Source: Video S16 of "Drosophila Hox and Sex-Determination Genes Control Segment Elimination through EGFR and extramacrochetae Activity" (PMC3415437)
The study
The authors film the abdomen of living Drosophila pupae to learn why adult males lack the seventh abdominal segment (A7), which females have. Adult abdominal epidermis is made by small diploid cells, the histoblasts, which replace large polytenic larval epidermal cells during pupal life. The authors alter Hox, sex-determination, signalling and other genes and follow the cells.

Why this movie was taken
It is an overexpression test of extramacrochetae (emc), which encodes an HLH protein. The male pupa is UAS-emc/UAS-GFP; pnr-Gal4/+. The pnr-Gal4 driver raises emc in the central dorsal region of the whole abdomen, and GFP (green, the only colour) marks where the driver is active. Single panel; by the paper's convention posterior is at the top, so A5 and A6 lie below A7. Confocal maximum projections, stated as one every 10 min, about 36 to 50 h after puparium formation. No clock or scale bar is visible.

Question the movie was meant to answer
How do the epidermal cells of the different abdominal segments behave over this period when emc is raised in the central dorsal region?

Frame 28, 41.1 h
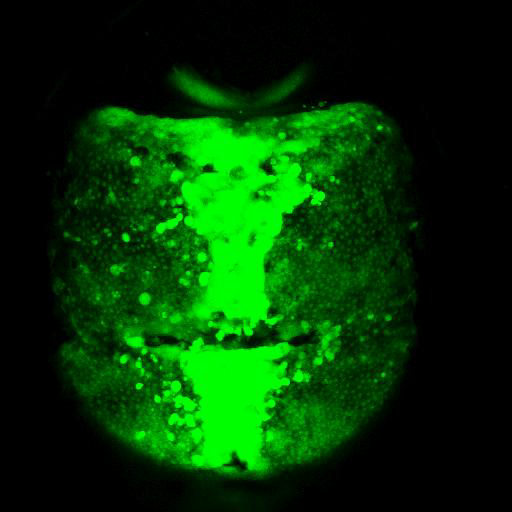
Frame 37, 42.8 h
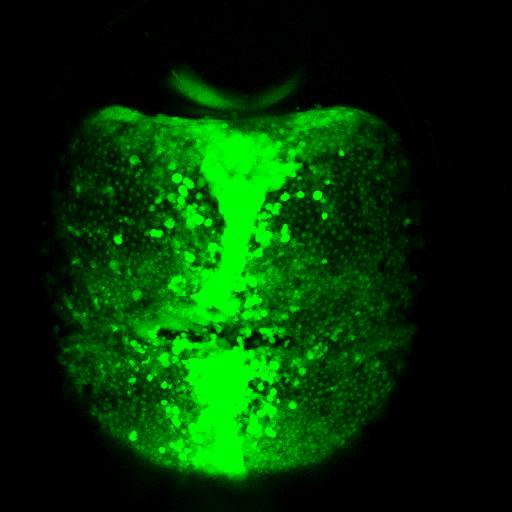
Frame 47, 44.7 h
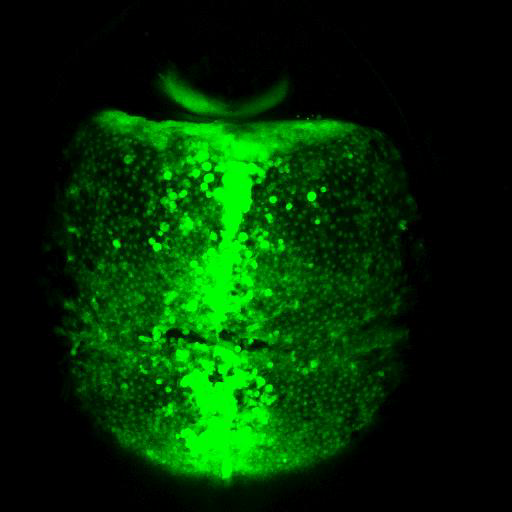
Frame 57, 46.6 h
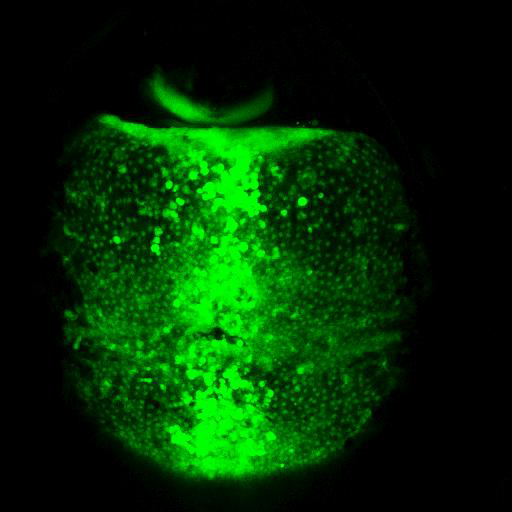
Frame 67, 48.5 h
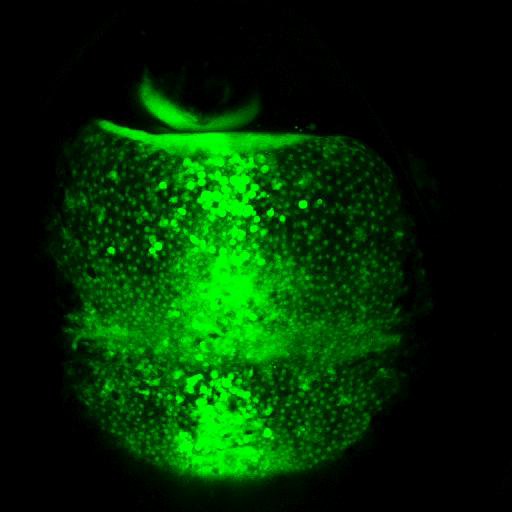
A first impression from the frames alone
The segment border closes inward from its two lateral ends, well after the neighbouring larval fields have narrowed. Frames: the slit spans much of the dorsal width at 40.4 h, with a bright body near each end. It is roughly half as long by 44.3 h, is temporarily split by a midline bridge, and shrinks to a trace at 47.9-48.5 h. It outlasts the solid larval columns of A5 and A6 by hours. Background: histoblast sheets of adjacent segments must meet across the border. Inference: weakly labelled border larval cells may be a distinct, late-removed population, with the adult sheets zipping shut from the corners. A fold opening and closing is an alternative.

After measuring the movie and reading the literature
Last larval border row closes from its sides
As the adult fly's belly skin forms, a thin dark gap between two body segments in one filmed pupa shortens from both ends towards the midline, most likely because a known row of larval border cells is replaced there.

What cannot be tested comes first: this movie has no membrane, nuclear or myosin marker and no matched control without emc, so the identity of the dark strip, zipping, a cable and any emc effect remain inferences from one pupa.

During pupal life the fly's larval abdominal skin cells are replaced by histoblasts spreading from lateral nests to the dorsal midline. The driver brightly labels blocks of dorsal larval cells, with a dark strip between A5 and A6. The first reader saw the strip close inward from its ends, well after the neighbouring blocks narrowed.

The inward closure is real at this border. The slit shortens from 204 px at frame 22 to 110 px at frame 46 and 10 px at frame 58, both ends advancing, with three threshold sets agreeing and the images showing the same. Frame differences are smooth until a black last frame. Bright round bodies bridge the slit, so the 'midline bridge' may be debris or haemocytes.

The lateness is only partly right. The slit halves 1.7-3 h after the adjoining columns, but at one tenth of starting size four of six column measures last as long or longer. Those widths rest on clipped, fading signal. Late closure holds at one of three borders: the A6/A7 and A4/A5 gaps are gone by about frame 32 while larval columns beside them persist.

The likely identity is ordinary. Before frame 24 the strip contains dim lobes that look like large cells, and this driver is described as active in segmental bands of larval cells. Medial convergence along a border or posterior band appears in two of five other movies: A6/A7 side arms in S4 and posterior histoblast bands in S6. None of the five shows a border outlasting its fields; in S4 and S5 the last larval cells form a midline column. A groove may add to, or alone explain, the darkness.

The source paper does not discuss this slit where I read, though Fig. S5 shows it. It does point out larval cells separating A6p and A7a nests, and Fig. 2D shows an unlabelled gap along A6. The central idea is in print: Bischoff 2012 describes, in wild type, a single row of larval cells persisting at the segment boundary, delaminating later and separating neighbouring histoblasts laterally.

What remains is a shortening curve and a possible A5/A6-specific delay in one pupa. I rate this a real but known process, of low interest.

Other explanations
1) A fold or groove flattening without a distinct cell population, about 18% alone; it may also contribute. For: thin, very dark line; border straightens at f5-24. Against: ends move inward progressively with the histoblast front; dim cell-like lobes early on. Not separable here without a membrane marker.
2) Covering by bright haemocytes or debris in the projection, about 5% as main cause. For: round bright bodies bridge the slit from f24 and may be the 'midline bridge'. Against: lateral parts are replaced by dim, small, regularly spaced nuclei.
3) Actomyosin cable or purse-string: a mechanism, untested; no marker or recoil.
4) Delay caused by emc: no support and no matched control; two other borders in the same emc pupa close early. About 2%.

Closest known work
NEAREST: PMC3314956 (Bischoff 2012, opened, passages read; its movies not seen). Wild-type movie legend: one row of LECs that delaminate later separates the histoblasts of neighbouring segments laterally; a later legend calls it the single row that persists at the segment boundary, lost on Rho1-V14 activation. It also discusses straightening of anteriorly bent boundaries. Same: late-removed border row, lateral position, straightening. Differs: segment A2, no slit-length time course in the passages read. Left as new: only the A5/A6 shortening curve and a possible border-to-border timing difference in one pupa.
PMC3415437 (source, opened): border LECs between A6p and A7a nests.
PMC13615693 (opened, passages): pnr-GAL4 in segmental bands of dorsal LECs.
PMC7729853 (opened, passages): A and P nests fuse as LECs are replaced.
PMC8967408 (opened, searched): nothing on segment borders found.
PMC7132776, PMC11472926: search results only, not opened.

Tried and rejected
First slit tracker: fixed crop cut off the slit as it drifted posteriorly. Second: picked up lateral dark specks, span about 275 px even after closure. Third: lost the slit when bright bodies interrupted it. Those slit lengths were discarded; a check uses inward end-tracking and agrees across thresholds and with the eye. It limits outward movement, so it favours shortening; the contact sheet shows shortening independently. S3 and S12 were uninformative (haemocyte nuclei). A check nuclear counts in S6 were too noisy to time the gap. The source's claim about emc and extrusion was not re-tested.

